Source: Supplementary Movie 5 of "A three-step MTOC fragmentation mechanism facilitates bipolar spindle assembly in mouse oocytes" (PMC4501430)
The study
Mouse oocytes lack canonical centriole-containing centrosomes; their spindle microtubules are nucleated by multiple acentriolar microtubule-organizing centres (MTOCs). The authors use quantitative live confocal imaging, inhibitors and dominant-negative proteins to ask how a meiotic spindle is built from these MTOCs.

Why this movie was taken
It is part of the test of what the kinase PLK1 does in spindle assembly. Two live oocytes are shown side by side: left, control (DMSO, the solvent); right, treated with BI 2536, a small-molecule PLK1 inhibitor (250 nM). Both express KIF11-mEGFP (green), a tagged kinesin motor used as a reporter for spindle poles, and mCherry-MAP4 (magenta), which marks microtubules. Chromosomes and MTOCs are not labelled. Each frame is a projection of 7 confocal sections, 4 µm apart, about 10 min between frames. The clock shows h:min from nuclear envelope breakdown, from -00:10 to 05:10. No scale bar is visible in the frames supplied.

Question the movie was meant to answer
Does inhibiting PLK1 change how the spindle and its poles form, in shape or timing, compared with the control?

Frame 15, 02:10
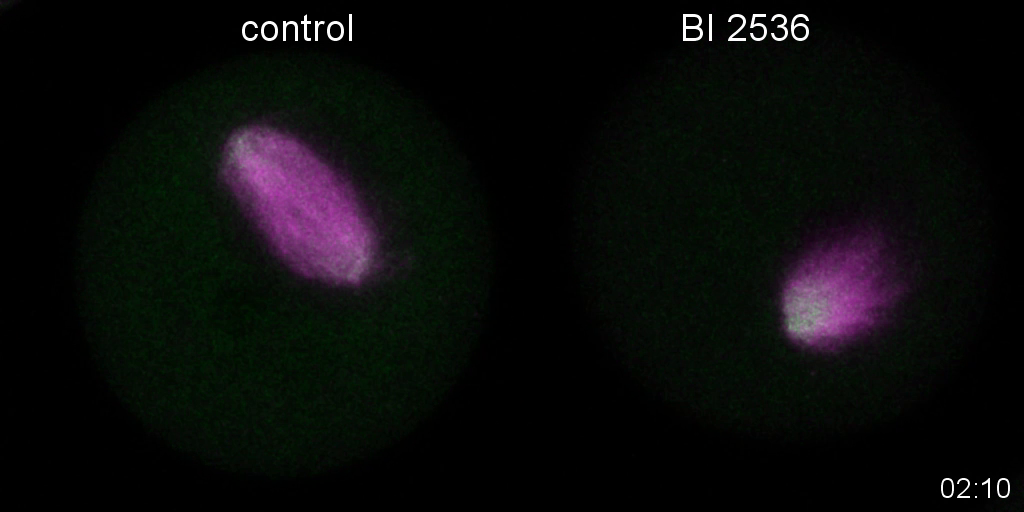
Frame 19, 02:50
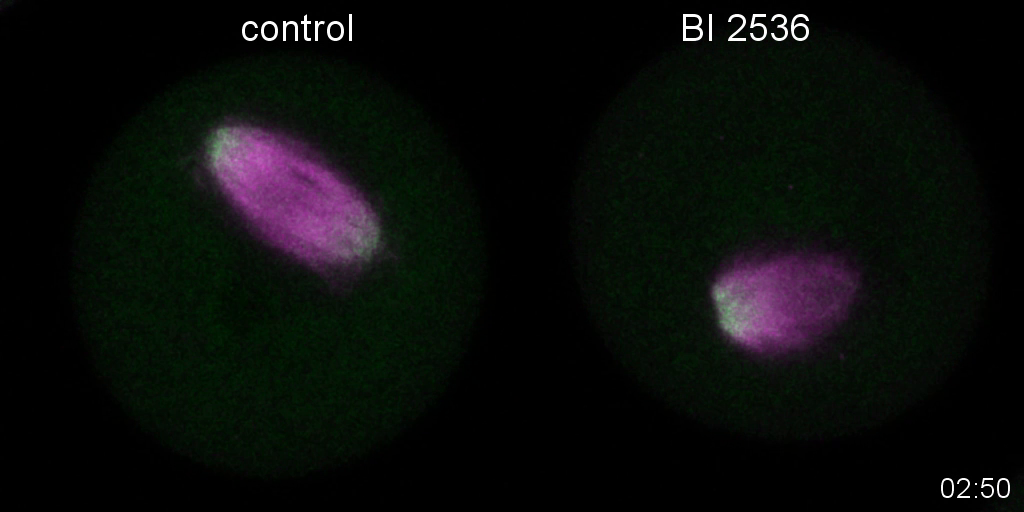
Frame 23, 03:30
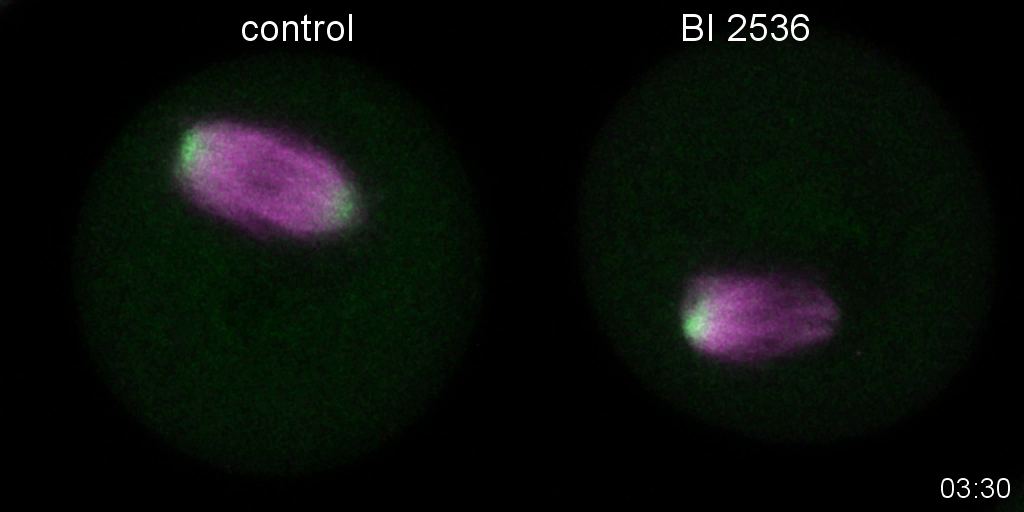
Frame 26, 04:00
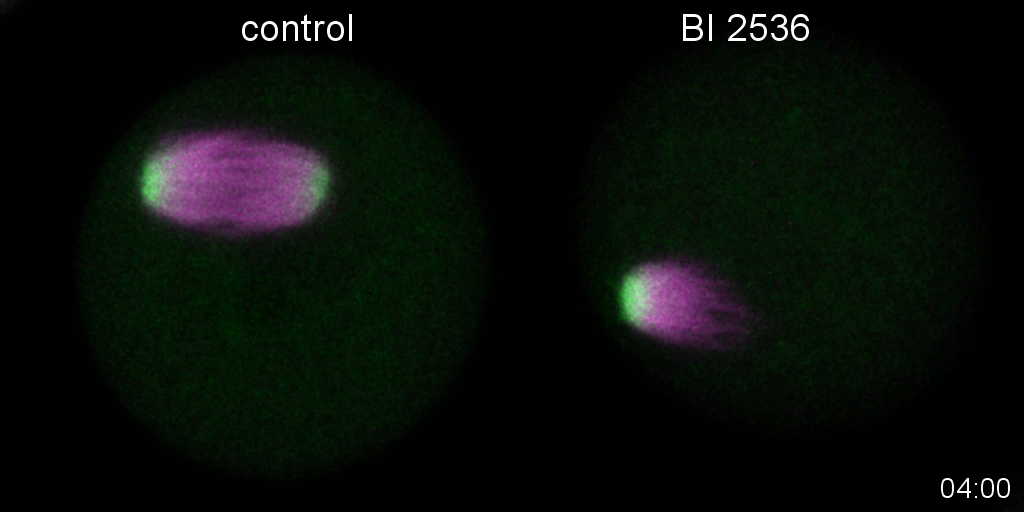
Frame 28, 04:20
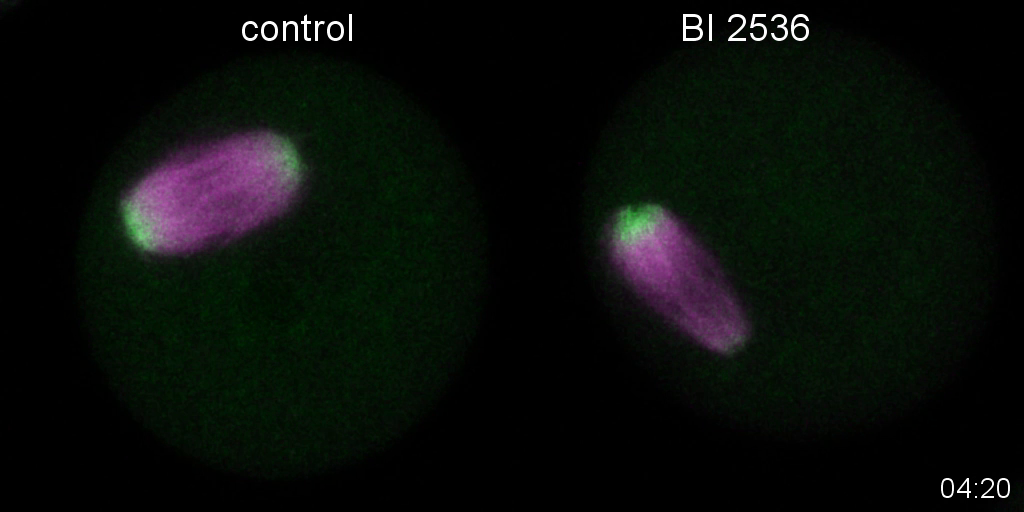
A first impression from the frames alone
The second end closes before KIF11 visibly gathers there. Seen in frames: the splayed far bundle ends draw into a defined, tapered edge by 02:50 (frame 19). KIF11 is only a trace there at 03:30-03:50 and clearly exceeds mid-spindle at 04:20 (frame 28), so closure leads visible polar KIF11 by roughly 40 to 90 min. Established knowledge: minus-end-directed motors and crosslinkers can focus microtubule ends without centrosomes. Inference: without PLK1 activity the second pole may be built by microtubule self-focusing first, with KIF11 accumulating later as minus ends collect. This would be a pole-assembly route with little MTOC material, and the order argues against KIF11 enrichment being the initial focusing step. Tilt and low KIF11 signal could distort the apparent order.

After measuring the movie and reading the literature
Second pole closes as its motor slowly gathers
In one mouse egg cell treated with a PLK1 blocker, the open end of the half-formed spindle closes and the motor KIF11 brightens there gradually, but the gap between the two is 0 to 50 minutes depending on how each is measured, and a compact spindle before bright KIF11 poles is also seen in untreated cells.

What cannot be tested here comes first. One treated and one control oocyte carry KIF11; no movie combines it with dynein, NuMA or an MTOC marker. Mechanism is untested, and timing rests on n = 1.

With PLK1 blocked, the spindle starts as one bright KIF11 pole and an open fan. The fan later closes and a second pole appears. The first reader proposed that closure leads KIF11 by 40-90 minutes and read this as self-focusing before motor arrival.

The late, weak second pole is real. The size of the gap is not. By a strict measure the far tip first sharpens at 03:10 and lastingly at 03:30; by laxer limits it is sharp at 02:50, as the reader said. KIF11 relative to microtubules, against mid-spindle, rises smoothly: 0.79 at 02:50, 1.02 at 03:00, 1.31 at 03:10. Other reference bands put lasting enrichment as late as 03:30, and raw KIF11 exceeds mid-spindle between 03:10 and 03:40. The lag is therefore 0-50 minutes by criterion, with 10-minute frames. Only the laxest pairing reaches the reader's range.

The control behaves similarly. Its mass has fairly sharp ends before either pole is enriched; both of two poles pass 1 at 02:00 and then climb for over an hour. Source Fig. 3b shows a compact untreated spindle with diffuse KIF11 at 1:20 and polar KIF11 at 4:30. Shape before bright KIF11 poles is thus ordinary, not specific to PLK1 inhibition. What may differ is amount: the treated far end has 0.20-0.26 KIF11/MAP4 at frames 19-21 against 0.37-0.45 at the control poles at 02:00.

The view can mislead. At 04:00, after closure, the end reopens for a single frame, length drops to 128 from 168 pixels and the KIF11 ratio to 0.62, then both recover. Tilt or focus can imitate the earlier state.

Movie 6 (1 of 1) shows a closed end with almost no Cep192 while the other pole holds a bright MTOC. The authors already say the weaker pole sometimes lacks MTOCs and that a smaller second pole forms late; Fig. 5a shows a closed, nearly KIF11-free end at 4:00. They scored poles by KIF11, so closure was not timed separately.

That KIF11 is not the first focusing step does not follow: brightness is not activity. The paper's own inhibitor data (Fig. 3j, 12 of 12 bipolar with KIF11 and dynein both blocked) speak to need more directly. Nearest other work is inside-out assembly (PMC5797964). What remains new is small: one uncertain time course.

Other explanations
1. Projection artefact. For: frame 26 recreates the open, KIF11-poor fan after closure; projected length rises from 124-137 px (frames 13-18) to 146-168 px (19-25). Against: oocyte area is steady in frames 16-25; transverse spread narrows steadily. About 35% that it contributes materially to the timing, 15% that it is the main cause.
2. MTOC-poor self-focusing with KIF11 later (the first reader). For: in Movie 6 (1 of 1) the far end has maximum Cep192 of 4.6 grey levels or less in frames 17-25 against about 230-250 at the other pole, though display range could hide faint MTOCs; NuMA recruits dynactin to new minus ends in mitotic cells. Against: a lead is absent under strict closure, and control and Fig. 3b show similar shape-first behaviour. Movie 6 tip sharpness is itself noisy (8-24 px). MTOC-poor pole about 70% in such cells; a distinct, PLK1-specific KIF11-late order about 10%.
3. Monopole splits and a small share moves to the far end (authors' wording). MTOCs are unlabelled in this movie: cannot tell.
4. KIF11 acts throughout the fan without polar enrichment. Compatible: monastrol leaves oocytes monopolar (Supplementary Fig. 7g, 12 oocytes). But Fig. 3j shows bipolar spindles in all 12 oocytes with KIF11 and dynein both blocked, so neither KIF11 nor dynein is strictly needed for bipolarity when both are off.

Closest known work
Nearest: PMC4501430 (opened), same experiment: late weaker pole, poles without detectable MTOCs, diffuse-then-polar KIF11. Left as new: only the frame-by-frame timing in one oocyte, which is criterion-dependent.
PMC4319955 (opened, passages): BI 2536 delays elongation from 2.4 to 3.7 h and lowers gamma-tubulin and pericentrin at poles, yet bipolar spindles form; no KIF11 timing.
PMC5797964 (opened, passages): mouse oocyte spindles assemble inside-out, poles completed last; no PLK1 inhibition.
PMC5706958 (opened, passages): NuMA recruits dynactin to new minus ends; mitotic cells.
PMC5674873 (opened, passages): kinase inhibition in mouse oocytes; bipolar spindles form without Plk4.
PMC8963883 (not opened, abstract from search): dynein keeps acentrosomal poles together in C. elegans.

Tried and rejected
Threshold width taper as closure measure: far/mid width stays mostly at 0.34-0.53 in frames 10-27 with no mark at closure. A single mid band and single fall-off limit: my first report used these; four bands and four limits widened the lag from 0-20 to 0-50 min. One control pole only: both now measured. Raw green alone is depth-sensitive; the ratio is better but frame 26 shows it is not immune. Saturation: only 6-10 pixels at 255 per tested frame, equal in all channels, consistent with caption text. Treatment difference in total KIF11: not supported by Supplementary Fig. 7f. Numerical match of Fig. 5a to a movie frame: not possible, figure files not available to the script.

